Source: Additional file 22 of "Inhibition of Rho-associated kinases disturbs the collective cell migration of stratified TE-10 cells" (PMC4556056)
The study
The authors grow TE-10 cells, a human esophageal squamous cell carcinoma line, at very high density in a silicone stencil on glass so that they pile up into a multilayered sheet. They scrape away about half of the sheet with a glass slide, remove the stencil, and film the remaining sheet next to the bare glass. They test what RhoA and the ROCK kinases do in the movement of the sheet, using inhibitors and siRNAs.

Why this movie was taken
It shows cells transfected with the second of two siRNAs against RhoA (RhoA-#2); other movies show a negative-control siRNA and ROCK siRNAs. Single panel, phase contrast only, no fluorescent marker; a companion movie shows H2B-GFP nuclei. In the first frame the sheet is in the lower part and the cell-free area above. According to the methods, filming began 24 h after wounding and lasted 48 h, one image every 15 or 30 min; about 96 distinct frames would fit 30 min. No clock or scale bar.

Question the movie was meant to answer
With RhoA knocked down, how do the cells at the wound edge and those further back move, what shapes do they take, and how do they keep or change contact with their neighbours?

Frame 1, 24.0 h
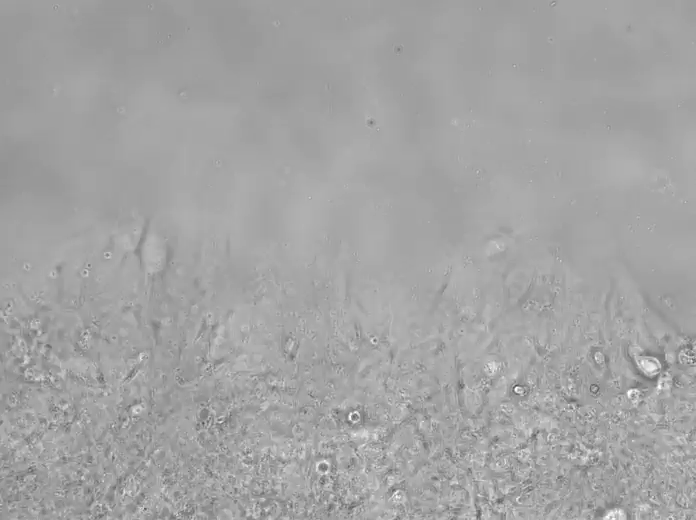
TE-10 cells, an esophageal squamous carcinoma line, are packed here into a multilayered sheet beside glass cleared 24 h earlier. In epithelial sheets generally, cells facing free space push out lamellipodia driven by Rac and Arp2/3 actin assembly and grip the glass through integrins, while cadherin junctions transmit pull to the cells behind. RhoA, acting through ROCK and formins, drives the actomyosin contraction that retracts cell rears, tensions junctions and restrains protrusion at the edge. This siRNA should lower RhoA, so the movie asks which of these tasks suffer; phase contrast cannot show how complete the knockdown is.

The sheet has already formed a thin, uneven margin. Its front cells are so flat that they barely stand out from the glass, and several are drawn out along the direction of advance, one reaching ahead with a narrow process and a long strand trailing back toward the sheet. That strand could be a poorly retracted tail or a stretched contact with a follower; only motion will tell. Farther back, the granular texture and indistinct cell borders fit stacked layers. The scattered round, refractile cells are probably dividing, dying or loosely attached. A single frame cannot establish speed or a RhoA-specific effect.

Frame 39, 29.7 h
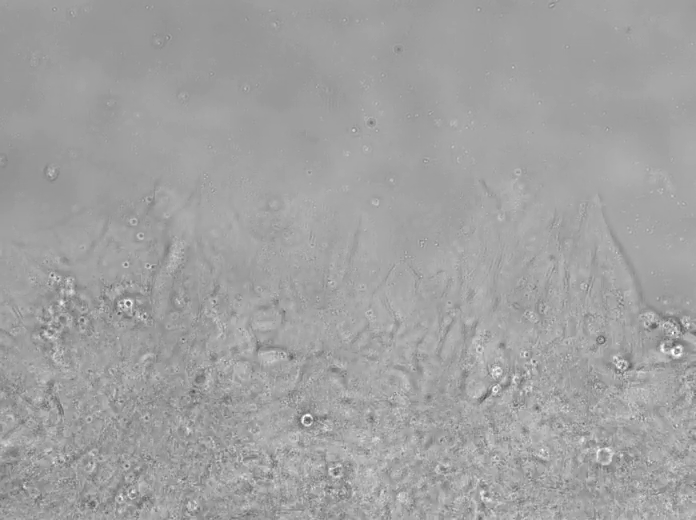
The sheet keeps advancing as a connected front while two of its marginal cells divide. The cell I read earlier as a stretched migrator was probably nearing mitosis: it rounds up within the first hour, stays round for about two hours, then becomes two joined bodies that flatten and lengthen along the direction of advance. A neighbour rounds later and splits sooner. Mitotic rounding and the cytokinetic ring normally depend on RhoA, so these cells probably retain enough of it, or escaped the siRNA. Whether the daughters fully separated is unclear, since the first pair settles into one long, granular shape.

Elsewhere the margin creeps forward unevenly. Near one flank, parallel elongated cells extend a wedge with a straight, sharp side running back to a lagging cluster of rounded cells, suggesting that contacts still carry tension. No front cell clearly breaks free. Without the control movie, none of this can be assigned to RhoA loss.

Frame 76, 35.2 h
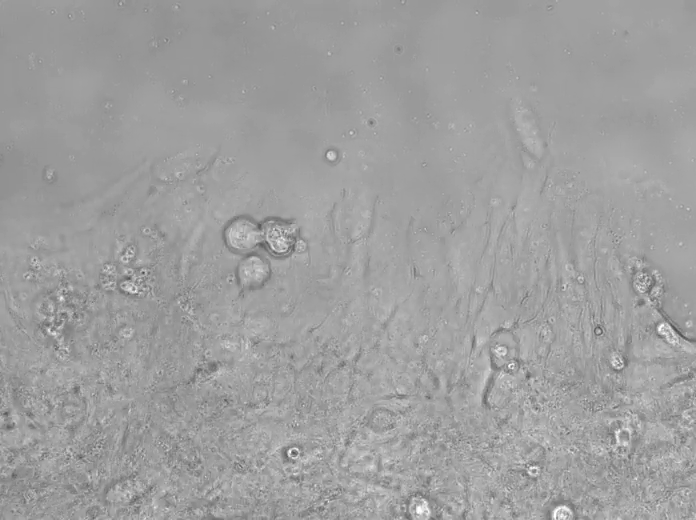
The sheet keeps advancing as joined streams while its thin zone divides and loses a cell at the front. Near the right-flank wedge, a leader with a long, granular body moves well ahead of its earlier position, and slender parallel cells follow behind it without an obvious gap, so adhesion still appears to couple them. The wedge's straight side disappears by about 31.6 h, so any tension there was temporary. The lagging rounded cells are later drawn into a chain linked by a taut strand.

A flat front cell, which shows two overlapping nuclei in the companion H2B-GFP movie of this same field, probably dies by apoptosis. It erupts into blebs by 30.7 h, then shrinks to a compact, bright body. In other cells, caspase-cleaved ROCK1 drives blebbing [PMC8087448], which would not need RhoA.

Farther back, a cell rounds by 30.1 h, is two bodies at 31.6 h and has flattened by 32.6 h; a front cell does the same between 33.7 and 34.7 h. These cells can still contract and furrow. Another cell, however, separates its chromosomes between 30.1 and 30.7 h while staying flat. Ect2 and RhoA normally drive mitotic rounding [PMC3763371], so weak RhoA could explain this, though it is a single case. Two round cells beside the dying body at 35.2 h hold condensed chromatin, so they are mitotic.

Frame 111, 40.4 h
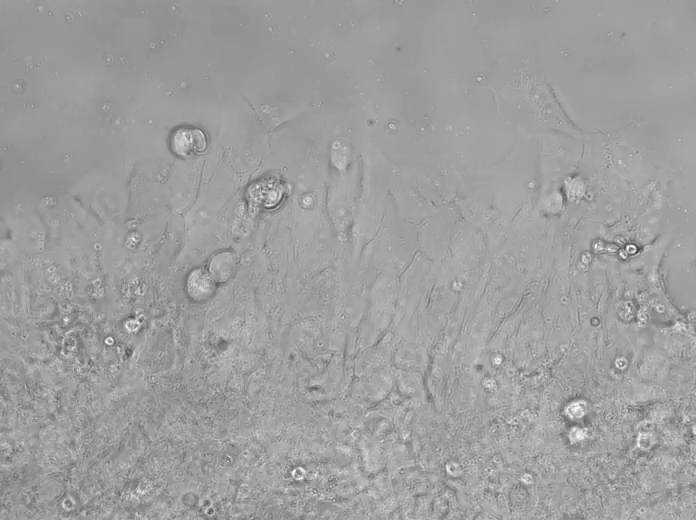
The sheet advances while many cells divide in its thin frontal zone, so cells reaching the glass keep cycling. Of the two mitotic cells beside the dying body, the rear one is two bodies at 35.8 h and has flattened by 36.2 h, when a third cell behind it is also paired. The other stays round until 37.3 h, is two smaller bodies by 37.9 h and flattens by 39.4 h. Near the left flank, another cell rounds and splits within about an hour. From 39.4 to 40.4 h, three more cells across the thin zone become pairs, as does one deep in the right sheet, and the broad front cell rounds and is cleft. These cells probably retain enough RhoA for rounding and furrowing, though final abscission cannot be seen. Lower crowding or stretch, which promotes division in other epithelia, might contribute.

The right-hand leader changes from a spindle to a broad, very thin cell from about 37.9 h, consistent with protrusion outweighing contraction, but also with normal spreading. Followers remain close behind. The dying body shifts forward, probably carried by the moving sheet. On the right flank, the taut strand gives way to a concave margin, suggesting that some tension persists.

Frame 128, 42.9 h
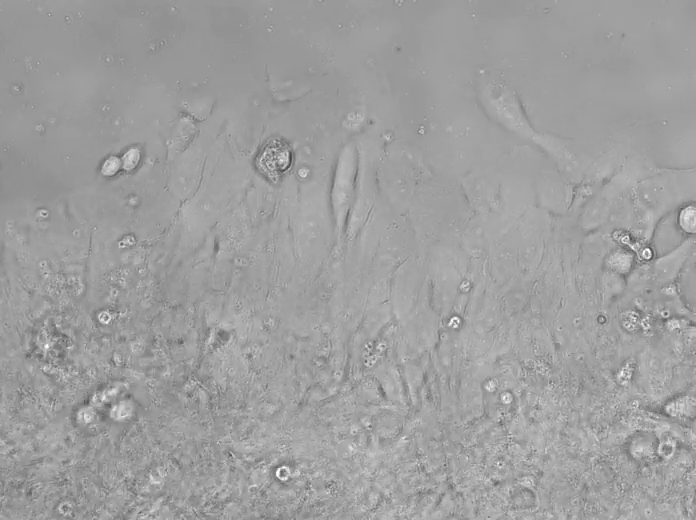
Mitosis continues across the advancing margin and now also shows in the stacked cells behind it. Two touching round cells behind the dying body were separate mitotic cells: one splits by 40.8 h, the other appears to by 41.4 h, and all have flattened by 41.9 h. A thin triangular cell at the left front rounds between 41.4 and 41.9 h and is cleft by 42.3 h. A right-side cell goes from round to paired over the same period. Deep in the left sheet, two touching round cells at 41.9 h have become four bodies by 42.9 h, and a third cell beside them pairs and flattens. These cells can evidently still contract cortex and furrow, so RhoA is probably not fully lost in them.

The right-hand leader narrows again, drawing out a long tail toward its followers, so its broad shape was transient, which weakens the idea of lasting unrestrained protrusion. The tail may reflect slow rear retraction, as RhoA loss could cause, or a stretched junction. In the companion H2B-GFP movie of this field the leader's nucleus is large and lobed, perhaps from an earlier failed cytokinesis. On the right flank, smoothly curved edges bound a cell-free gap, consistent with remaining tension.

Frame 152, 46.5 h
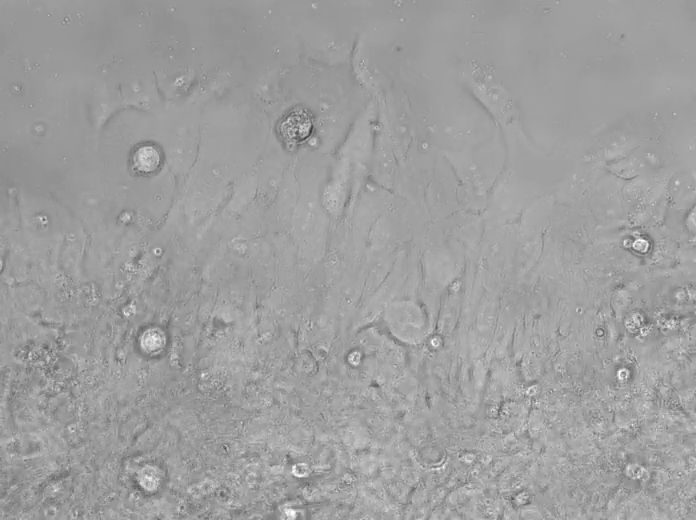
A burst of mitosis sweeps the thin frontal zone. At least five cells go from round to paired bodies, most reflattening within about two hours, while the central margin keeps advancing. The spindle cell behind the dying body shows the sequence best: it retracts into a round cell by 43.4 h, is deeply furrowed at 44.4 h, and its progeny lengthen again by 45.9 h. A long spindle farther back also rounds within about 0.6 h, so some narrow shapes here precede mitosis rather than mark strong migrators. Prompt furrowing argues for residual RhoA activity in these cells. The central pair moves back together after furrowing but keeps two separate nuclei in the companion H2B-GFP movie; failed abscission cannot be excluded.

One mitosis is abnormal. In the central sheet a large cell forms a broad, flat disc instead of a sphere, and its chromatin is Y-shaped from 45.5 h, so its spindle probably has three poles. Weak rounding would fit low RhoA, while extra poles often follow earlier failed cytokinesis. Two left-side cells remain round, their outcomes open.

The right-hand leader's tail shortens and broadens by 44.0 h but still tapers toward the sheet at 46.5 h. A thin strand links its rear to a rounding follower at 44.4 h, possibly a contact or retraction fibre.

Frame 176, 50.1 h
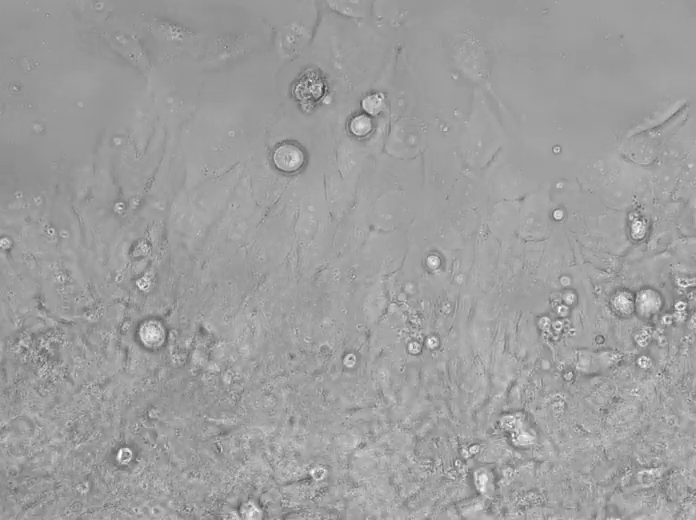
The thin frontal zone keeps advancing and dividing, but some cells die in mitosis behind it. The round cell at the left front splits by 48.0 h and flattens soon after. The one deeper in the sheet stays round throughout, its chromatin condensed in the companion H2B-GFP movie, so it is probably delayed in mitosis; RhoA loss is only one possible cause. Behind the dying body, a spindle rounds by 48.0 h over a metaphase plate and is two touching bodies by 49.5 h. It is a neighbour of the earlier divided pair, whose two nuclei lie apart just behind it.

In the central sheet, the flat cell with Y-shaped chromatin never rounds. Its chromatin breaks into several masses by 47.6 h, and a string of small bodies lies there by 48.6 h, suggesting death after a multipolar division. A separate cell beside this debris rounds, is two bodies at 49.5 h and has sunk back by 50.1 h, so it divided. Toward the right flank, a flat cell with plate-like chromatin at 49.0 h gives way to a cluster of small bodies by 49.5 h, probably another death in mitosis. The adjoining large round pair is probably two mitotic neighbours, because the first did not shrink.

The central and left leaders stay joined to followers as the front reaches the edge of view.

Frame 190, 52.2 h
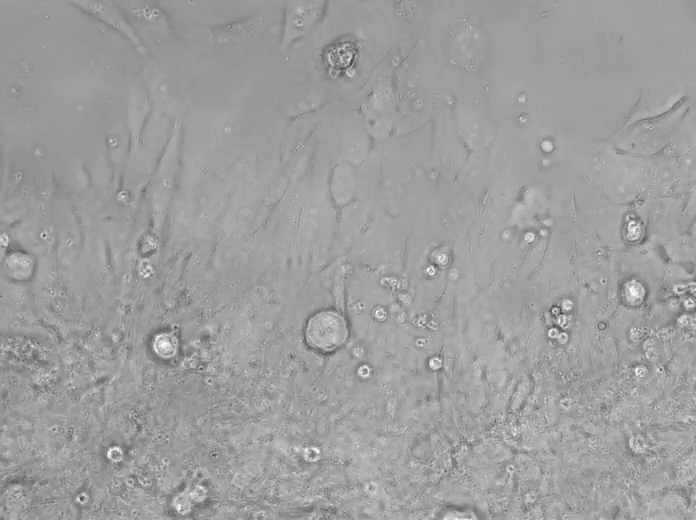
The frontal zone is still advancing and dividing quickly. The spindle that rounded behind the dying body at 48.0 h, a single mitotic cell, completes its flattening. The large round cell beside it splits by 50.5 h, and its progeny have spread by 52.2 h. Toward the right flank, a thin cell retracts, rounds by 51.1 h, is two bodies by 51.6 h and reflattens by 52.2 h. Of the large round pair there, one member splits from 50.5 h while the other stays round, supporting the reading of two mitotic neighbours. Such fast furrowing again suggests retained RhoA activity in these cells.

In the central sheet, an unusually large cell rounds by 51.6 h, trailing a process toward the front, probably a retraction fibre or cell contact. In the companion H2B-GFP movie its chromatin forms a ring at 50.5 h and then condenses, so this is mitotic entry. Its size might reflect extra DNA after failed cytokinesis.

The persistently round left-side cell becomes brighter and more contracted, so death after mitotic arrest is possible. A refractile cell deep in the right side holds condensed chromatin and has sunk back into the sheet by 50.5 h, so it more probably divided than died. The apoptotic-looking clusters persist.

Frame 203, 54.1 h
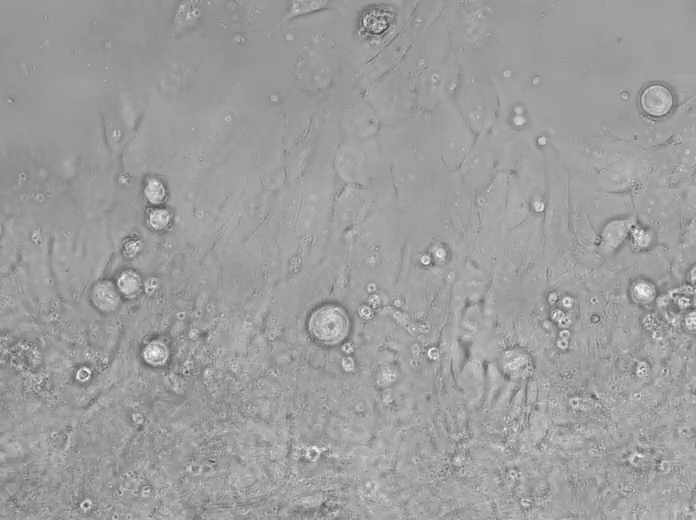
Division keeps pace with the advance of the thin frontal zone. The round cell at the left margin splits and spreads by about 53 h. Nearby, a spindle rounds by 52.8 h, elongates by 53.2 h and is furrowed by 53.8 h, ending as two compact bodies along the direction of advance. Its speed again suggests enough RhoA activity to contract cortex and furrow. Just behind, two touching cells round almost together between 53.2 and 54.1 h, probably neighbours entering mitosis. The thin, concave-edged cell on the right flank also retracts into a sphere by 54.1 h, so its front extension is given up, probably for mitosis.

The unusually large central cell loses its trailing process but stays round and uncleaved for over two hours, so mitosis may be prolonged; polyploidy or RhoA loss remains speculative. The persistently round left-side cell neither splits nor fragments, leaving death after arrest unconfirmed. The dying body is carried farther forward while the sheet behind stays largely continuous.

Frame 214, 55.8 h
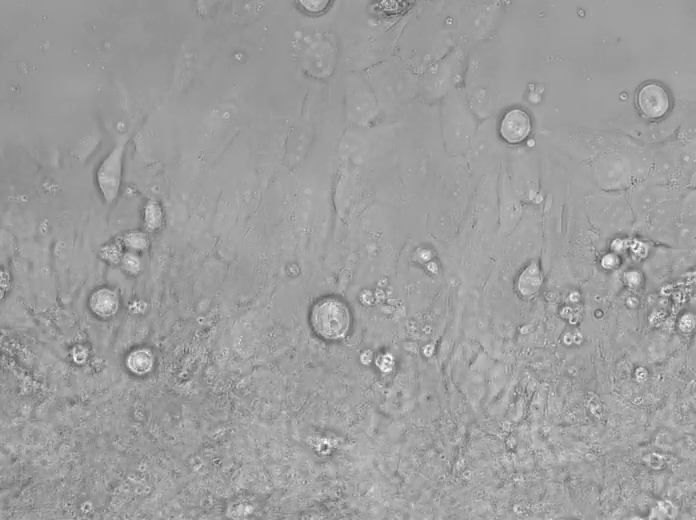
The advancing zone continues to divide while several of its front cells give up their spread shape. The central leader reaching the edge of view is a sphere by 54.7 h, and a spindle near the right-hand front thickens by 55.2 h and is round by 55.8 h. Both are probably entering mitosis, which temporarily removes them from traction. The sphere on the right flank already holds a metaphase plate by 54.7 h in the companion H2B-GFP movie. On the left, one of the two touching round cells splits by 54.7 h and its progeny flatten by 55.2 h; its partner stays round with its own plate, confirming two separate cells. On the right flank, two cells beside the granular cluster become paired bodies by 55.2 h, so furrowing still works in many cells.

The large central cell has now stayed round for nearly four hours with its chromatin condensed, so its delay is in mitosis, though the cause is open. Behind it, a granular cell contracts into bright bodies by 55.8 h, either dying or dividing. Deeper on the right, a rounded cell becomes two bodies at 54.7 h and flattens; the parallel ridges beside it vanish by 55.2 h, perhaps as local tension relaxes.

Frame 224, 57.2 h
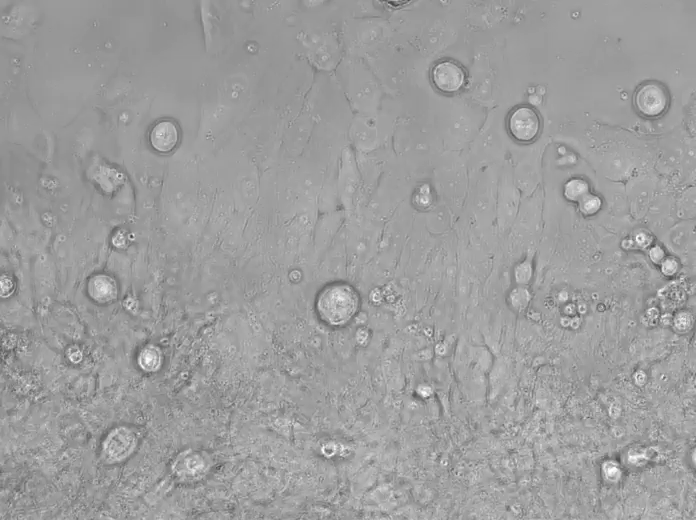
Division now runs through most of the visible frontal zone, and cells deeper in the sheet also begin to contract. The left spindle rounds by 56.2 h, furrows by 56.6 h and is flattening by 57.2 h. A tapered cell near the right flank follows the same course, leaving two bodies in line with the advance, and two cells farther right also become pairs. A thin central cell becomes two bodies by 56.6 h without a full sphere being seen; rounding may have been partial or missed. Such fast furrowing again argues for retained RhoA activity in these cells.

Two more thin front cells round by 57.2 h, probably for mitosis. The two right-hand front spheres, the second left-side round cell and the large central cell remain uncleaved, the last for over five hours. The second left-side cell still holds a metaphase plate in the companion H2B-GFP movie. Delay is therefore confined to some cells. Deep in the left sheet, two large granular cells contract into ovals by 57.2 h, perhaps early mitosis or death. The contracted cell behind the large one is gone by 56.6 h without leaving a new cluster of remains, so it may have respread rather than died.

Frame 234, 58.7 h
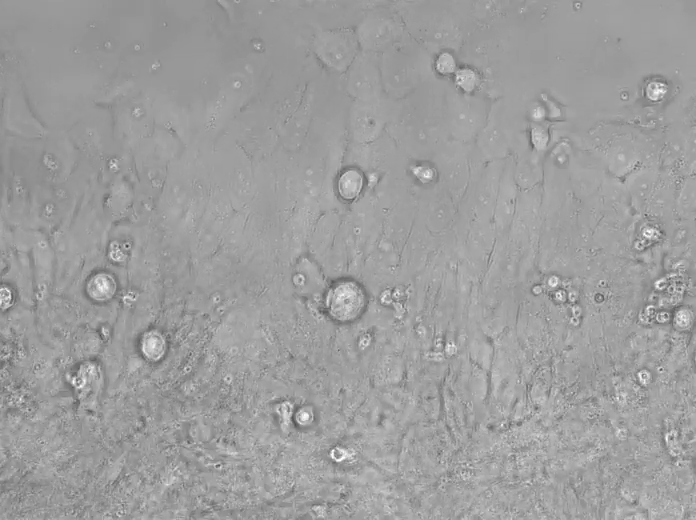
The frontal zone keeps cycling, and the deeper sheet cycles too. The two large granular cells deep in the left sheet were dividing, not dying: each becomes two bodies by 57.7 h, and both pairs have sunk back into the sheet by 58.7 h, so division is not confined to the thin front. The left front sphere also splits by 57.7 h and respreads, while a cell just behind it rounds and furrows by 58.3 h. Both central-right front spheres divide, the one that rounded first by 57.7 h and the newer one by 58.3 h. Many cells therefore still furrow promptly, probably with residual RhoA activity.

The sphere farther right, which had held a metaphase plate, contracts by 57.7 h into a compact, bright body with a flatter part beside it. Its chromatin lengthens at that moment in the companion H2B-GFP movie, so it may be leaving mitosis unevenly or dying. A contracted cell in the central sheet becomes two small, unequal bodies by 58.7 h; one is already flattening, so division and fragmentation both remain possible.

A central spindle rounds between 58.3 and 58.7 h. The large central cell remains uncleaved after nearly seven hours; the thin extension now beside it belongs to a neighbour whose own chromatin forms a plate by 58.7 h.

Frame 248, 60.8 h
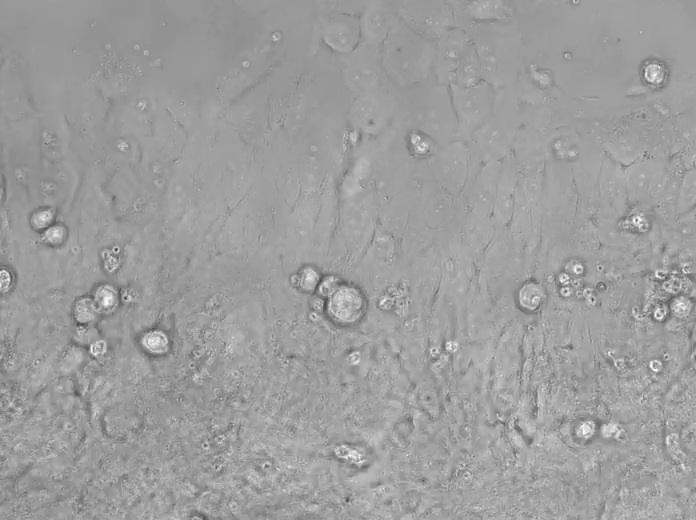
The sheet keeps advancing while mitosis runs from its thin front into deeper regions. The front pairs have flattened back into the margin by 59.3 h, and the central sphere splits by 59.8 h, its progeny elongating along the direction of advance by 60.8 h. On the left, a thin cell contracts at 59.3 h, rounds by 59.8 h and is cleft by 60.8 h. Cells behind the large round cell and deeper on the right form brief pairs by about 60.8 h, probably also dividing. Such fast furrowing again suggests residual RhoA activity.

The large central cell stays uncleaved after nearly nine hours. The neighbour beside it contracts, but its chromatin separates into three masses at 59.3 h in the companion H2B-GFP movie, so it is probably undergoing a three-way division; two main bodies are visible by 60.8 h. One long-round left-side cell gains a similar-sized partner by 60.8 h. This is probably a daughter of a cell that divided just behind it at 59.3 to 59.8 h, because the round cell's own metaphase plate collapses into one compact mass. The other becomes smaller and angular, perhaps failing. Nearby, a granular cell gives way to bright bodies by 59.3 h, probably by apoptosis.

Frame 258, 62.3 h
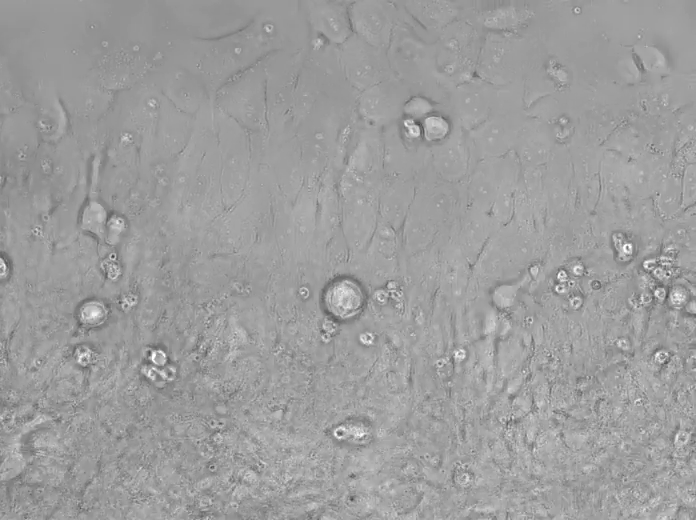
The frontal zone keeps advancing and dividing, but one cell that stayed rounded for hours now dies. The angular left-side cell, round since about 44.4 h and with condensed chromatin in the companion H2B-GFP movie, remains a compact oval through 61.9 h, then is a cluster of bright bodies by 62.3 h. This suggests apoptosis after some 17 hours of mitotic arrest; whether RhoA loss caused either is unknown. Its neighbour is single and round again, consistent with the partner seen at 60.8 h being a cell that respread. Re-fusion after failed cytokinesis is less likely but cannot be excluded.

At the front, a cell beside a small compact body that rides forward with the sheet is round by 61.3 h and is two bodies by 62.3 h. The compact sphere at the right-hand front did not die: it becomes two spreading bodies by 62.3 h, each with its own nucleus, so it divided and at least one daughter was hours late to re-adhere. The deep-right and left pairs have flattened, supporting division, as have the bodies beside the large central cell. That cell remains uncleaved after more than ten hours. Prompt furrowing elsewhere still argues for residual RhoA activity in those cells.

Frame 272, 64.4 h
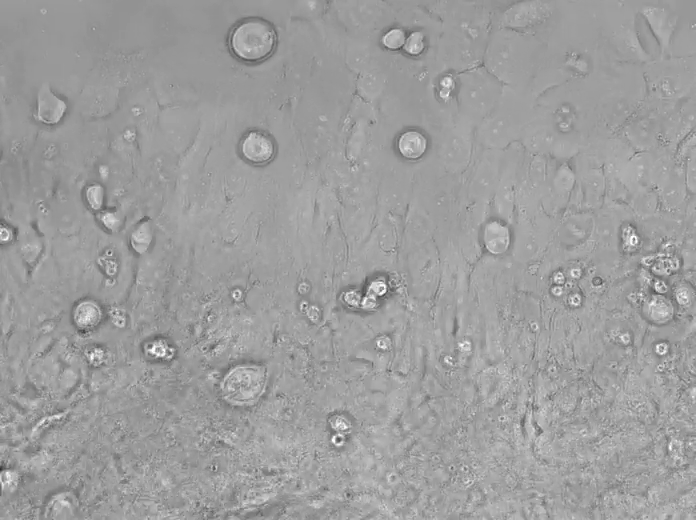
The large central cell finally dies rather than divides: still a sphere at 62.9 h, it has shrunk around bright bodies by 63.4 h and is in pieces by 63.8 h. Its chromatin stayed condensed in the companion H2B-GFP movie, so more than eleven hours of rounding without cleavage, then fragmentation, points to apoptosis after mitotic arrest, as in other arrested cancer cells. RhoA loss need not be the cause, since it would be expected to block furrowing more than mitotic exit.

Elsewhere the frontal zone divides briskly. On the left, a cell drops its forward process, rounds by 62.9 h and is two bodies by 64.4 h. A right-side cell is cleft by 63.8 h and nearly flat by 64.4 h, while a central front cell goes from angular to paired within an hour. These cells probably retain RhoA activity. A broad, multi-pointed front cell becomes an unusually large sphere by 63.4 h. It had two overlapping nuclei, and its mitotic chromatin gives about four times the H2B-GFP signal of an ordinary mitotic cell behind it, so it is probably binucleate and polyploid, perhaps after an earlier failed cytokinesis. Deep in the left sheet, a large granular cell contracts into an oval by 64.4 h, like earlier ones that divided. The long-round left cell remains uncleaved.

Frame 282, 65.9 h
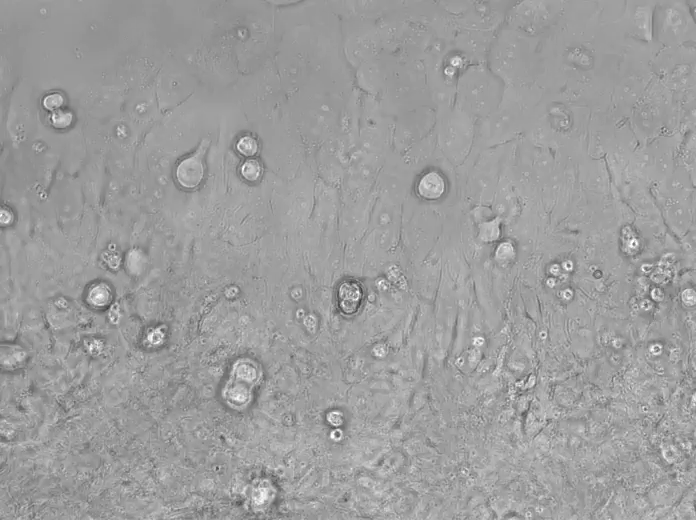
The frontal zone keeps dividing while its daughter cells rejoin the advancing sheet. The unusually large front sphere becomes two bodies by 64.8 h, with its chromatin in two masses, and has flattened by 65.4 h. It completed a two-way furrow within about two hours of rounding, so neither its size nor its probable extra DNA meant arrest, and it evidently kept enough RhoA activity to cleave. A thin left-side cell runs the whole sequence here: round by 64.8 h, paired by 65.4 h and flattening by 65.9 h. Two more front cells and a right-side cell also become pairs. The granular oval deep in the left sheet rounds and divides by 65.9 h, as predicted. Prompt furrowing again favours residual RhoA activity in these cells.

Two spindles contract late, one fully round and the other keeping a process toward the front, probably both entering mitosis. The long-round left cell stays uncleaved. The dead large cell's fragments gather into one compact oval beside a separate granular cluster, through clumping or perhaps engulfment by a neighbour. A bright, irregular cell deep in the sheet has an open outcome.

